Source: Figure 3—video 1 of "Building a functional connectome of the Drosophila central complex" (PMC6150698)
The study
The authors test pairs of cell types in and around the fly central complex. In brains dissected from adult females, they activate one type with light (CsChrimson) and image calcium in another (GCaMP6m, brighter when calcium rises) by two-photon microscopy.

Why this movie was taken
It shows one tested pair, PF-LCre (columnar neuron, CsChrimson) and SMPL-L (lateral accessory lobe interneuron, GCaMP6m). Top left: average fluorescence, with the measured region outlined in yellow. Top right: the pair; the red box marks roughly the imaged area. The rows below are labelled Before Mecamylamine, Mecamylamine (a blocker of nicotinic acetylcholine transmission; 50 µM in the methods) and Wash. Each has the fluorescence movie in false colour (left) and its ΔF/F0 trace (right), where a dot marks the current time. The grey band, about 0 to 1 s, is stimulation; the methods give 30 pulses of 590 nm light at 30 Hz for drug tests. Vertical scales differ between plots. Time is in seconds; no scale bar.

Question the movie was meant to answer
Does SMPL-L calcium change when PF-LCre is stimulated, and does mecamylamine affect this?

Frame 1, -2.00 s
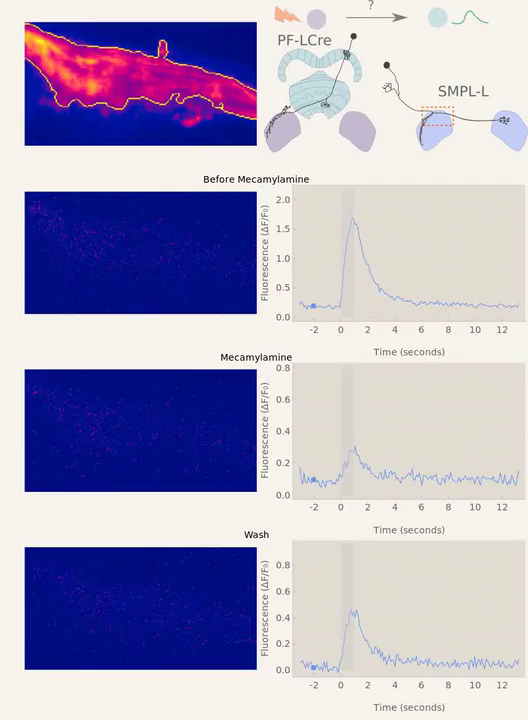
SMPL-L neurons are at rest here, two seconds before any light reaches their suspected partners. PF-LCre columnar neurons link the protocerebral bridge and fan-shaped body to the lateral accessory lobe region, so they could carry central complex output toward premotor circuits. SMPL-L interneurons have processes in that lobe and extend to the opposite one; the measured region covers a thick bundle of their neurites at the lobe's upper edge.

Light will open CsChrimson, a cation channel, and depolarize PF-LCre. If those cells release acetylcholine onto SMPL-L, directly or through intermediates, nicotinic receptors should depolarize SMPL-L and calcium should enter, probably largely through voltage-gated channels, brightening GCaMP6m. Mecamylamine tests the nicotinic step, and the wash tests whether the block reverses.

For now, GCaMP6m shows only sparse flicker along the neurites in all three conditions, and the traces sit flat near 0.2, 0.1 and 0.02 ΔF/F0. The preparation therefore shows no large spontaneous calcium events against which an evoked response would be hard to see. The small baseline offsets may reflect how F0 was chosen, so they do not establish different resting calcium. The full traces are already drawn, but only the dots mark the present moment.

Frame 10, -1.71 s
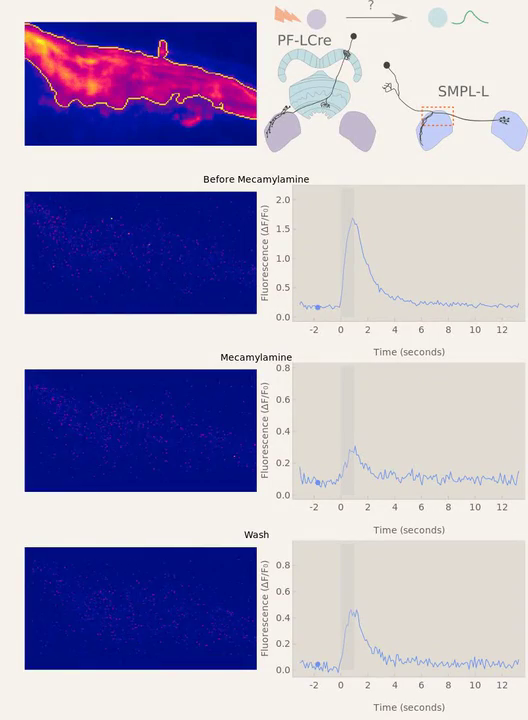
SMPL-L neurons stay at rest over this third of a second, with no coordinated calcium rise in any of the three conditions. The mean signals remain near 0.17, 0.08 and 0.04 ΔF/F0, within their baseline scatter.

The speckles along the neurites come and go from one frame to the next without spreading or persisting. GCaMP6m typically takes hundreds of milliseconds to dim after calcium falls, so such brief, isolated points are most likely photon noise where the indicator is abundant, rather than local calcium events.

The steady baseline also gives no sign that the imaging laser, which can weakly excite CsChrimson in some preparations, is progressively recruiting SMPL-L through PF-LCre. A constant low drive cannot be excluded. Mecamylamine's effect on the evoked pathway cannot be judged from this interval, because PF-LCre has not yet been stimulated.

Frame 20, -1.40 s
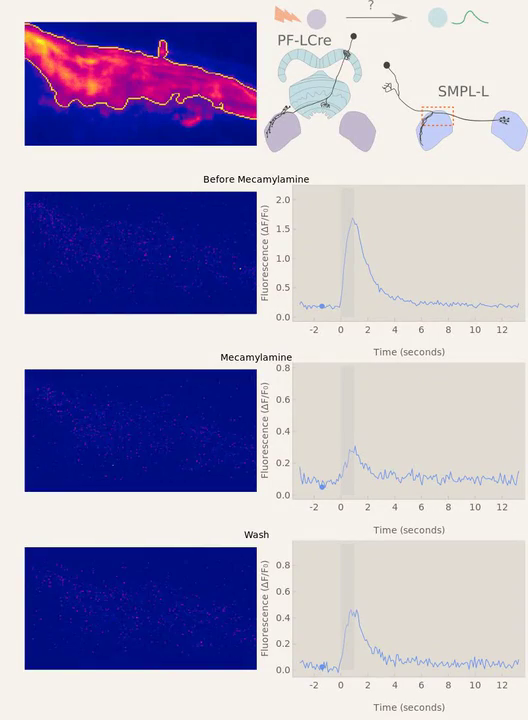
SMPL-L neurons remain at rest: calcium did not visibly change in any condition, and the region's mean now sits near 0.19 before the drug, 0.05 in mecamylamine and 0.02 in the wash. The small dip in mecamylamine lies within that trace's baseline scatter, so it should not be read as the drug progressively silencing the cells.

A flat baseline does not mean SMPL-L receives no input. Weak cholinergic drive, or activity below the threshold for strong calcium entry, could go undetected by GCaMP6m. Comparing baselines across rows would not reveal it reliably either, because ΔF/F0 normalization can hide differences in resting calcium. The useful comparison will be how far each trace rises from its own baseline once PF-LCre is activated.

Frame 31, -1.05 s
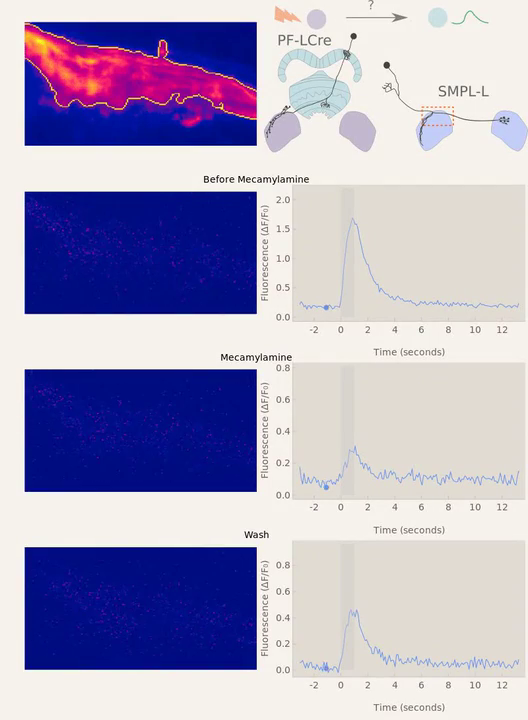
SMPL-L neurons are still at rest one second before PF-LCre is activated, with the region's mean ending near 0.16 before the drug, 0.05 in mecamylamine and 0.01 in the wash. The mecamylamine signal climbed back to about 0.09 within this interval before dipping again, which supports the earlier reading that its low points are scatter rather than progressive silencing.

The wash signal jumped from about -0.01 to 0.07 and fell back within about two tenths of a second. GCaMP6m usually releases calcium too slowly for such a quick fall, so these swings are probably measurement noise rather than brief SMPL-L firing. Since noise alone can move a single sample by nearly 0.08 ΔF/F0, size is a poor test in the two later recordings: a calcium rise driven by PF-LCre will need to persist over several images and spread along the neurites to count as a response.

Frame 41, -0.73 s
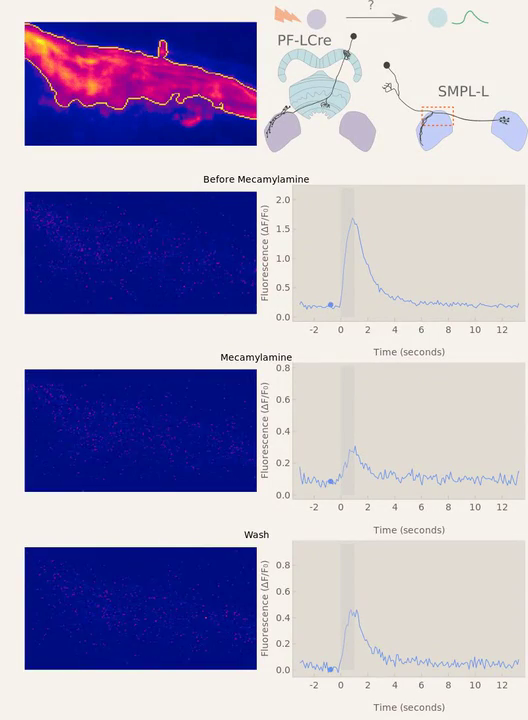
SMPL-L neurons remain at rest, with no sustained calcium rise in any of the three recordings. Before the drug, the region's mean edges from about 0.16 to 0.22, within the scatter of its baseline. With PF-LCre not yet stimulated, it cannot be an evoked response, and it is too small and brief to show spontaneous firing. The speckles look denser at the end of the interval in all three rows at once; the rows are separate recordings, so a simultaneous change comes from the video and not from SMPL-L calcium. In mecamylamine the mean recovers to about 0.09 and holds there, again arguing against progressive silencing.

In the wash, the mean jumps to about 0.06, then drops to about -0.02 within roughly a tenth of a second. That is faster than GCaMP6m normally dims, so it is probably noise, as large as the earlier swing. A real response should be judged mainly by its persistence and spread along the neurites.

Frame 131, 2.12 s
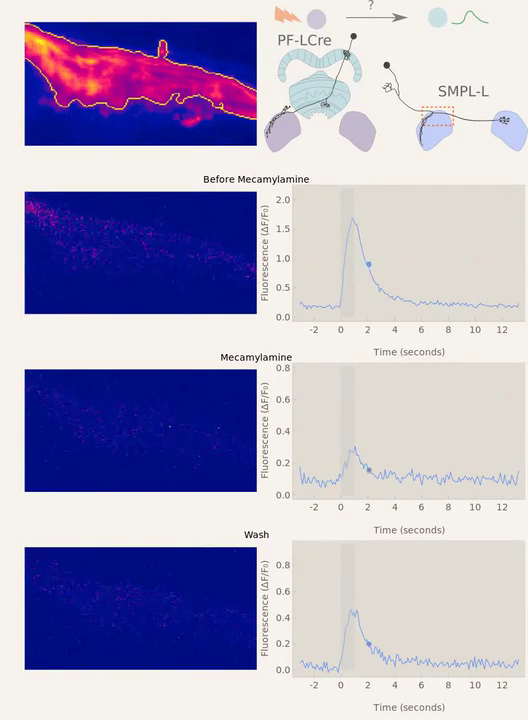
PF-LCre activation has driven a strong calcium rise in SMPL-L neurons, and calcium is now returning toward rest. Before the drug, the mean climbs from light onset to about 1.7 ΔF/F0 just before the pulses end. GCaMP6m brightens along the whole bundle but not evenly: the upper margin, and the narrow end where the bundle seems to enter from above the lobe, gain two to three times their resting brightness, the broader body of the bundle less than one. That end reaches half its rise about 0.2 s after the upper margin. Judging from the diagram, the strong path is probably the main neurite tract and the weaker body its branches in the lobe. The rise through the train suggests repeated transmitter release adding calcium faster than SMPL-L clears it. About half remains 1.1 s after the peak, a decline that probably combines calcium clearance, indicator unbinding and any lingering synaptic drive.

Measured from each baseline, the peak rise is about 1.5 before the drug, 0.2 in mecamylamine and 0.4 in the wash. The drop of more than 80% indicates a largely nicotinic pathway, though not necessarily a direct synapse. The remainder, seen mainly along the upper margin, could reflect incomplete block or another transmitter. The partial recovery argues against run-down alone. It too is strongest along the upper margin and weak at the narrow end, so the tissue or focus may also have shifted between recordings.

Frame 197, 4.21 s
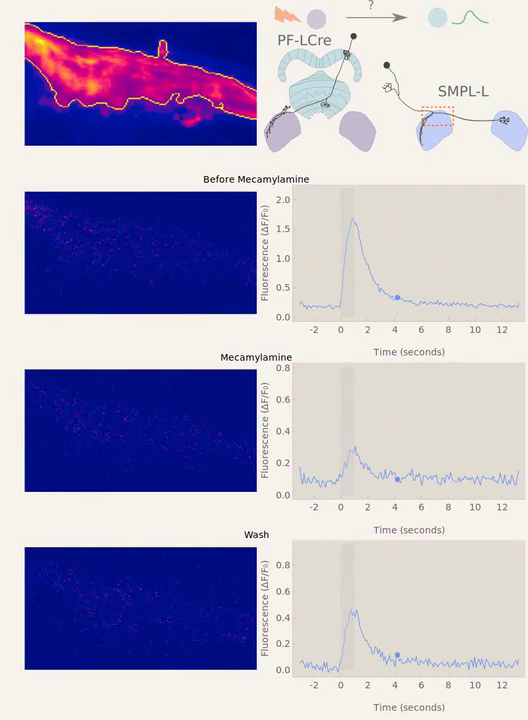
SMPL-L neurons have cleared most of their evoked calcium, three seconds after the light drive to PF-LCre ended. Before the drug, the mean falls from about 0.9 to 0.33 ΔF/F0, leaving roughly a tenth of the peak rise above baseline. GCaMP6m dims along the whole neurite bundle. At about 3 s, roughly a fifth of the rise is left along the upper margin and at the narrow end, against about a tenth in the body of the bundle, so calcium stays raised longest where it rose most.

The decline is fast until about 3 s, then slows. Chrimson closes with a time constant near 25 ms at room temperature [PMC5931537], so channel closing cannot account for this tail. Pumps and buffers slowly removing residual calcium, or weak lingering input, could. The lack of a second rise argues against PF-LCre switching SMPL-L into a self-sustaining active state.

In mecamylamine the signal has returned close to its baseline scatter, near 0.1. The wash signal averages about 0.07 by the end, slightly above baseline. Responses this small are too noisy to tell whether the drug changes the decay itself; its clear effect remains on response size.

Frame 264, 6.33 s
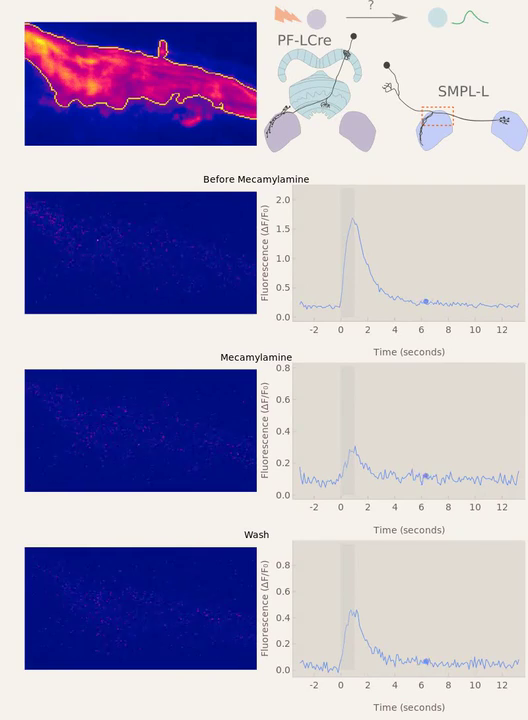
SMPL-L neurons are finishing their return to rest, with the last evoked calcium draining slowly. Before the drug, the mean slips from about 0.33 to an average near 0.25, with dips to 0.2 and a last value of 0.28, so only about 4 to 6% of the peak rise remains. GCaMP6m leaves only sparse speckles along the neurites, much as before stimulation. The wash signal eases from about 0.12 to 0.06, close to its resting scatter, while the mecamylamine signal fluctuates around 0.1 with no clear trend.

Calcium neither rebounds nor falls clearly below baseline after the response. PF-LCre activation therefore evokes one transient, with no visible delayed second phase. A late inhibition cannot be excluded, because GCaMP6m reports hyperpolarization poorly when resting calcium is already low. The fading tail fits slow calcium extrusion and release from buffers, although weakening synaptic drive could look the same.

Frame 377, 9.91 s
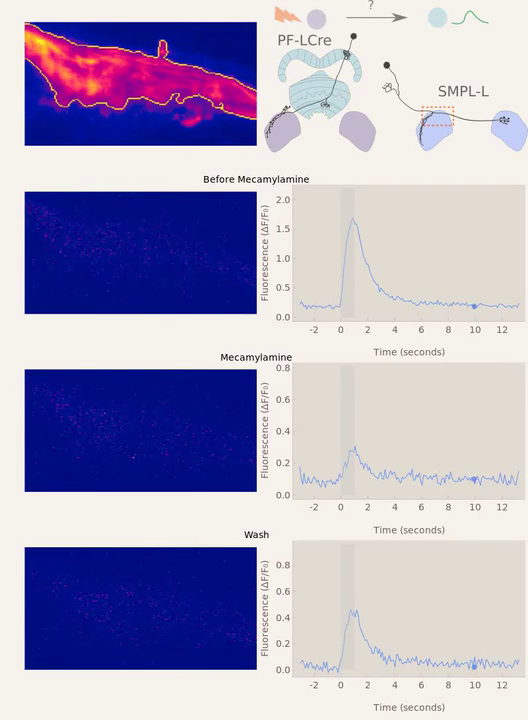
SMPL-L neurons are almost back at rest, with only a trace of the calcium evoked by PF-LCre still detectable. Before the drug, the mean drifts down from about 0.25 to an average of 0.22 over the last second; the final sample, 0.19, lies inside the pre-stimulus range, but the average is still about 2% of the peak rise above it. Only sparse GCaMP6m flicker remains along the neurites. In mecamylamine the signal stays near 0.1. In the wash it mostly scatters between about 0.02 and 0.08, ending near the bottom of that range.

The pre-drug signal keeps sinking toward its starting value, so the slow tail is probably residual evoked calcium rather than an upward drift in fluorescence. The recovery also shows that SMPL-L can still clear calcium after the strong response, with no sign of a lasting overload. One second of PF-LCre drive therefore leaves almost no persistent calcium signal here. This does not exclude lasting changes in synaptic strength, such as depression of release, which resting GCaMP6m would not reveal and only another stimulation could test.

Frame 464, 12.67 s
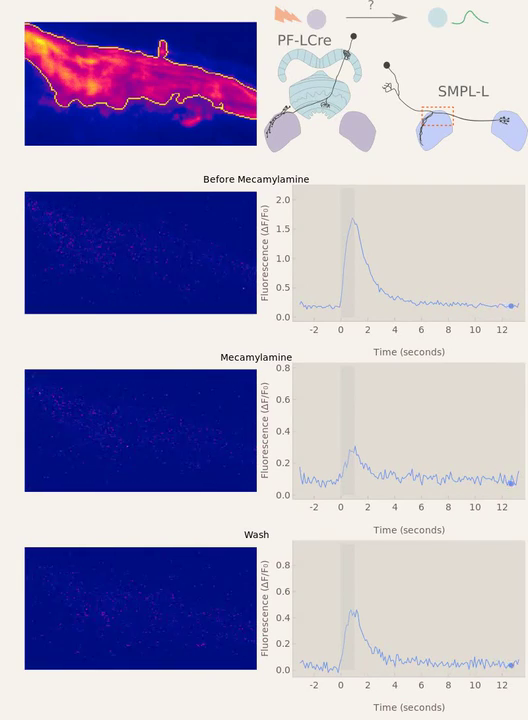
SMPL-L neurons are at rest more than 11 s after the drive from PF-LCre ended, with no delayed calcium rise in any recording. Before the drug the mean loses its last small excess, averaging about 0.20 near the end. The final samples are near 0.20 before the drug, 0.07 in mecamylamine and 0.04 in the wash, all within baseline scatter, and only the usual sparse GCaMP6m flicker remains along the neurites. This supports a single evoked transient, with no sign that the circuit keeps reverberating once its input stops.

The movie therefore supports a functional excitatory path from PF-LCre to SMPL-L that depends largely on nicotinic transmission, whether direct or through intermediates. The evidence for reversal is weaker: the wash regained only about a sixth of the response lost in the drug. Mecamylamine probably leaves the tissue slowly, but run-down could also contribute. A higher resting fluorescence shrinking ΔF/F0 is unlikely, because the bundle looks somewhat dimmer at rest in the wash than before the drug, if the rows share one display scale. The narrow end of the bundle dims most, which fits a shift of tissue or focus between recordings and could hide part of the recovery. A no-drug time control would help separate these.

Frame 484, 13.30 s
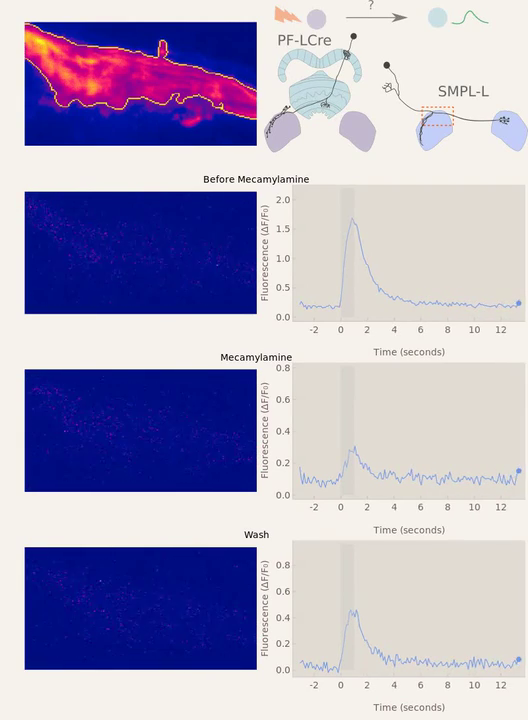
SMPL-L neurons are still at rest as the recordings end, with no sustained calcium rise along the neurites. All three signals tick up in the last sample, to about 0.24 ΔF/F0 before the drug, 0.15 in mecamylamine and 0.08 in the wash, while GCaMP6m shows only its usual scattered flicker. The mecamylamine signal swung between about 0.06 and 0.13 just beforehand, so its final value is slightly above its recent range, as is the pre-drug value, but one sample cannot show that a rise persists.

These are separate recordings, and all three drawn traces also begin high at about -3 s, as they end. A shared uptick at the final sample is therefore more likely an edge effect of acquisition or processing, or chance, than spontaneous SMPL-L firing. It gives no reason to infer a late response to PF-LCre, and the main result stands: a single evoked transient, strongly reduced by nicotinic block and only partly restored in the wash.

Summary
PF-LCre columnar neurons can excite SMPL-L interneurons in the lateral accessory lobe, mostly through nicotinic acetylcholine receptors. From -2 to 0 s, SMPL-L rested, with only noise-like flicker. Light, expected to depolarize PF-LCre through CsChrimson, then drove SMPL-L calcium up within the 0 to 1 s pulse train. Before the drug, the signal rose from about 0.2 to 1.7 ΔF/F0, peaking near 0.9 s, as transmitter release probably drove calcium entry faster than the cells cleared it. About half the rise remained at 2.1 s, a tenth at 4.2 s and about 2% at 9 to 10 s, with no second event through 13.3 s. The tail outlasts Chrimson's closing, about 25 ms [PMC5931537], so it probably reflects calcium clearance, GCaMP6m kinetics and perhaps lingering input. Mecamylamine cut the peak rise to about 0.2; the wash brought it to about 0.4, with a similar time course.

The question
Yes: SMPL-L calcium rises when PF-LCre is stimulated, and mecamylamine strongly reduces the rise. The movie answers the first part clearly. The flat frames from -2.00 to -0.73 s, the brightening of the bundle between about 0.2 and 2.5 s, and the 2.12 s frame show it; the traces give the peaks. The signal outlasts the light by seconds, and two other pairs in the same study show no rise during the light, so stray stimulation light is an unlikely cause; a brain without CsChrimson is not shown. The drug effect is also clear, with over 80% of the rise lost. Its reversibility is only partly answered, because the wash regained about a sixth of the loss, and slow washout, run-down or a shift of tissue or focus could explain the shortfall. A direct synapse is not shown.

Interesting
1. SMPL-L neurites do not respond uniformly. Before the drug, the bundle's upper margin and narrow end gain two to three times their resting brightness, the broader body less than one. Because this is relative to rest, indicator abundance alone should not explain it. The narrow end also reaches half its rise about 0.2 s after the upper margin, too late for simple electrical spread, so its calcium may build up more slowly or come from other neurites. Confidence is high for the pattern, moderate for the lag and low for the cause. Single-cell labelling with per-neurite ΔF/F0 would test it.

2. A small response survives mecamylamine, rising about 0.2, persisting over many images and lying mainly along the upper margin, where the wash response is also strongest. The block may be incomplete, or another transmitter, receptor type or electrical coupling may contribute. I am fairly sure it is real but not of its cause. Higher doses, other nicotinic blockers and gap-junction mutants would test it.

3. The pre-drug rise slows and peaks just before the pulses end. Release may depress, receptors may desensitize, or calcium entry and clearance may be nearing balance. Confidence is low, given GCaMP6m's speed. Longer trains with SMPL-L voltage recordings would separate these.

